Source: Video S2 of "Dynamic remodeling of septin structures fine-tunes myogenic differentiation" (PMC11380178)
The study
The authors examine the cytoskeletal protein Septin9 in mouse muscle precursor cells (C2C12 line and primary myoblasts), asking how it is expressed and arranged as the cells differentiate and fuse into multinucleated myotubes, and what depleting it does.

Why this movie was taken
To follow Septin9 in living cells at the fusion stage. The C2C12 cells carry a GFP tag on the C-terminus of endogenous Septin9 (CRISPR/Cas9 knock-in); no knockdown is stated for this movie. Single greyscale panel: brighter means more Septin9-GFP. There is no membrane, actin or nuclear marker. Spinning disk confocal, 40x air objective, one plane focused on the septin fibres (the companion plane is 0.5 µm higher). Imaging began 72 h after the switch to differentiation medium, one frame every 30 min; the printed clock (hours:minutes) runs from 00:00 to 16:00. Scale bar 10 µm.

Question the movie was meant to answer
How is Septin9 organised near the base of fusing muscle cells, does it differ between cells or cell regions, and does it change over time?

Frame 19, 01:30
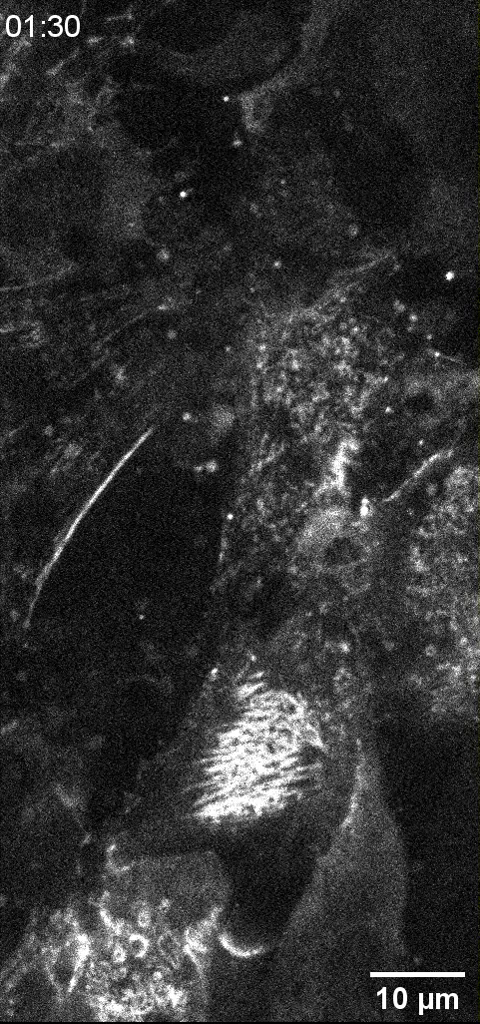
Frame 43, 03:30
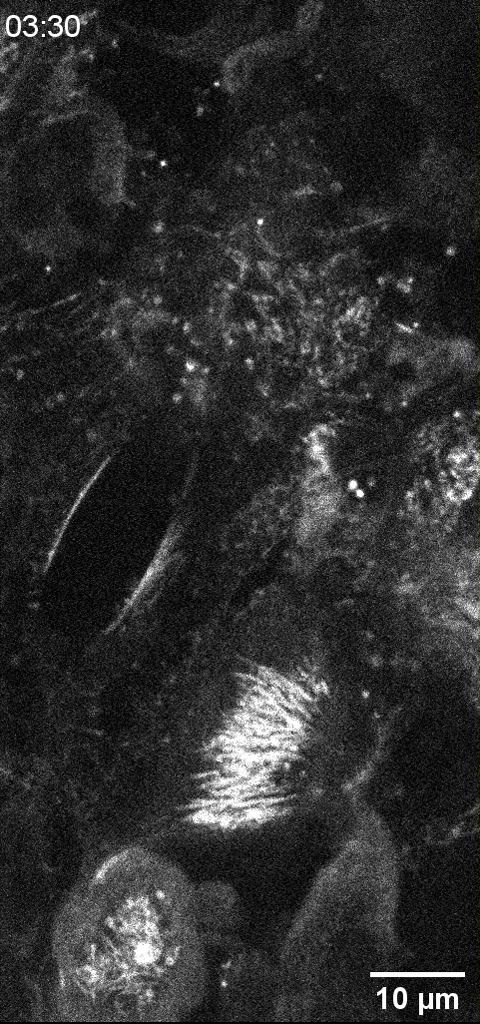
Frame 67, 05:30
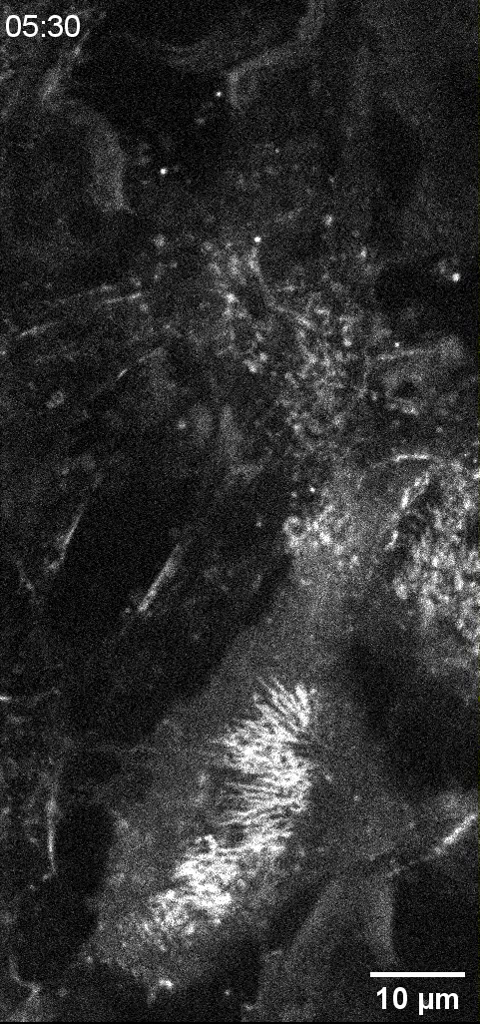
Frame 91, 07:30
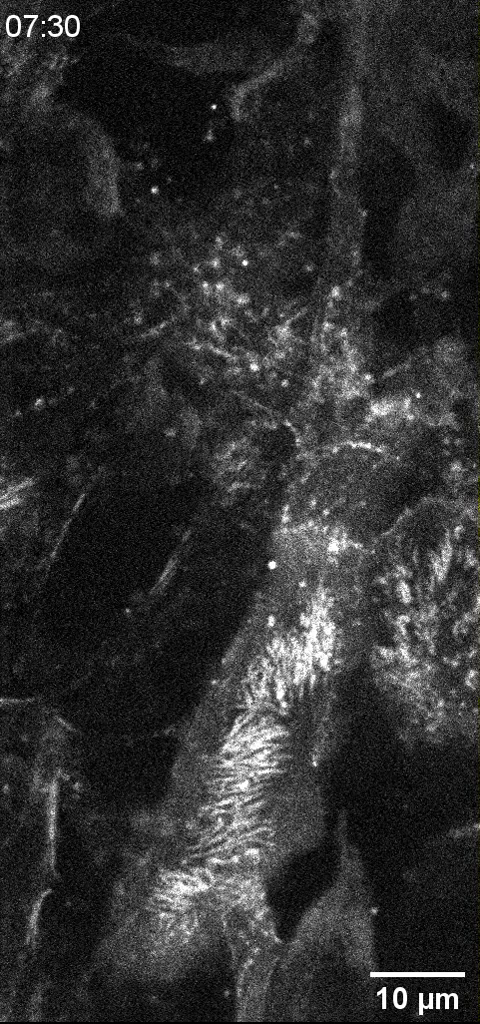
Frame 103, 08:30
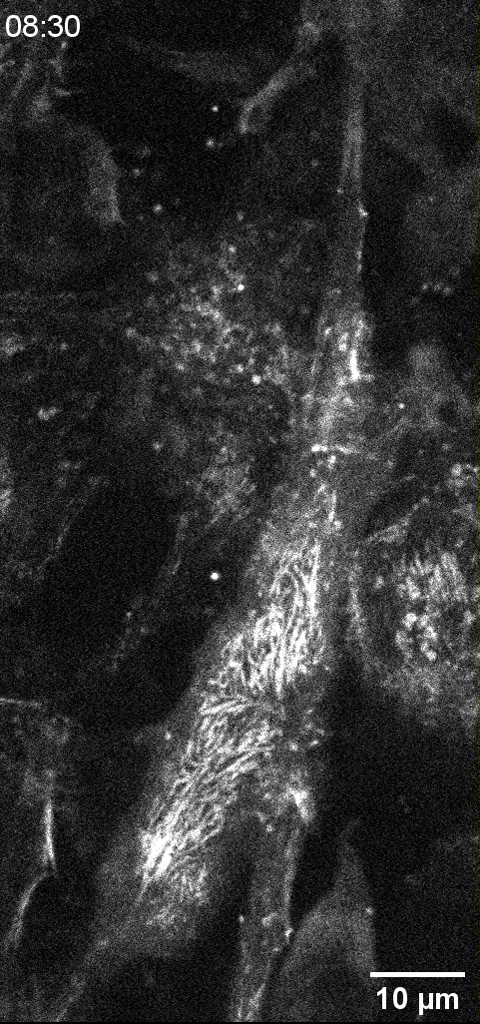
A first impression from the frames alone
Smooth Septin9 evens out first, while the two assemblies take over an hour to join. Seen: between 03:30 and 04:00 the rounded outline and the dark gap vanish and smooth signal becomes similar on both sides, while the incoming tangle stays separate, becomes short parallel fibres by 04:30, and forms one band with the old array only by 05:30. Inference: if this is fusion, soluble and filamentous septin pools merge by different routes, and the incoming assembly is reordered and annealed rather than dissolved. Fusion is not proven without a membrane marker.

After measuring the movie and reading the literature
Loose septin evens out before filament patches join
In the one pair of muscle precursor cells filmed as they appeared to fuse, the dark gap filled with smooth Septin9 signal within one 30-minute step, while the two bright filament patches stayed apart for two frames and formed one band 1.5 hours after the gap was first seen filled.

This is one pair of cells, with no membrane or nuclear marker and one image per 30 minutes. Membrane continuity and filament exchange cannot be tested here. A test of whether nuclei carry the patches came out against that idea.

One cell carries a dense array of Septin9 fibres; the other is rounded and holds a tangle. The file contains 33 distinct time points, each repeated six times. The 03:30 frame is displaced by about 1.6 µm, so I aligned the frames and measured again.

The central sequence holds. Between 03:30 and 04:00 the rounded outline disappears and the dip between the cells, 25-37 grey levels before, stays at or above about 58. Smooth signal left of the receiver's array rises from 38 to 57 while a neighbouring cell and an empty hole stay flat. In the incoming cell it falls from 88 to 63 by 04:30. The ratio drops from about 3 to 1.4 and then about 1. Against this, receiver signal to the right of the array was already 59 at 02:00, a fixed box in the contact zone had reached 61 earlier, and the plane 0.5 µm higher never equalises. Fusion remains the best reading, and the authors call it fusion.

The bright patches lag. At all three aligned settings they are apart at 04:00 and 04:30 and joined at 05:30; at 05:00 the answer depends on threshold. First bridging took 0.5-1.5 h and a single band 1-2 h, so 'over an hour' is fair only for the band.

Reordering of the incoming tangle is weak: alignment rises to 0.67 at 04:00 but is 0.12 at 05:00, and a non-fusing patch varies as widely. Annealing without dissolution is not supported: assembled signal falls in both patches.

The cause of joining is untested. The receiver's patch was drifting towards the other cell before the gap closed, and no nuclear shadow is seen under the incoming patch, although Figure 5B draws nuclei there. An ordinary reading suffices: a diffusible pool mixes fast, large assemblies slowly.

The source paper says filaments mixed and reorganised after fusion, and its 4:00 inset shows smooth continuity with two patches. The lag is printed but, in the passages read, not described. Ten searches found no septin match; slow gain of centrosome proteins by nuclei after fusion is the nearest other precedent opened.

No second event was available in two other movies. Two-colour Septin9 cells with membrane and nuclear labels, imaged every 1-2 minutes, would decide.

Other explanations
1. Overlap or spreading without fusion. For: active lamellipodia, no membrane label, right-hand receiver signal within its earlier range. Against: incoming smooth signal falls as the left-hand receiver signal rises, and no internal border reappears. About 0.1.
2. Focus, drift or height change. For: 03:30 is displaced by about 15 px, and the receiver's middle-plane basket collapses in that step. Against: result survives registration; two other patches do not collapse in that step (right neighbour 3719 to 4230 basal and 1354 to 1795 middle; upper patch 7883 to 8729 and 2015 to 1874). That upper patch did halve in the middle plane at other steps (8057 to 4103 at 02:00-02:30), so middle-plane totals are fragile. About 0.05 as sole cause.
3. Dissolution and regrowth: some incoming filaments disassemble and reassemble between the patches. For: assembled signal falls in both patches; basal total recovers from 26671 at 04:30 to 30425 at 05:30. Against: the incoming patch never disappears; out-of-plane movement gives the same numbers. About 0.35 as a substantial contributor.
4. End-to-end annealing: filaments unresolved. About 0.15, untested.

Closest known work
Nearest opened: PMC11380178 (source). Same event; reports that perinuclear filaments mix after fusion. Left as new: only the order and timing (smooth pool first, patches 1-2 h later), in one event.
PMC2788420 (opened, passages): after heterologous fusion, centrosome proteins build up slowly on foreign nuclei (little at 6 h, more at 24-48 h). Same kind, slow redistribution of a structural component in shared cytoplasm; different proteins, fixed cells, no septin.
PMC9355566 (opened, passages): Septin7 filaments in C2C12, reduced fusion on knockdown; no live fusion of septin assemblies in the passages read.
PMC5812636 (abstract only, not opened): cytoplasmic and nuclear tags to monitor myoblast fusion; no septin.
Ten searches returned no paper timing soluble versus filamentous septin mixing in cell fusion.

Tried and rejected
Gain, bleaching or display artefact: rejected with static neighbour and hole. Frame displacement at 03:30: real, about 15 px; corrected, conclusions hold. A first registration by whole-area phase correlation was too noisy to use; template matching also scattered between regions at some times. Fixed contact box as sole proof of gap closure: rejected, earlier values reach 61. Alignment as proof of reordering: rejected, a non-fusing patch swings as much. Conserved assembled signal as proof against dissolution: rejected, it falls. Nuclear shadows as proof that nuclei carry the patches: came out against. Second event at 10:00-14:00 as a repeat: donor off-frame.

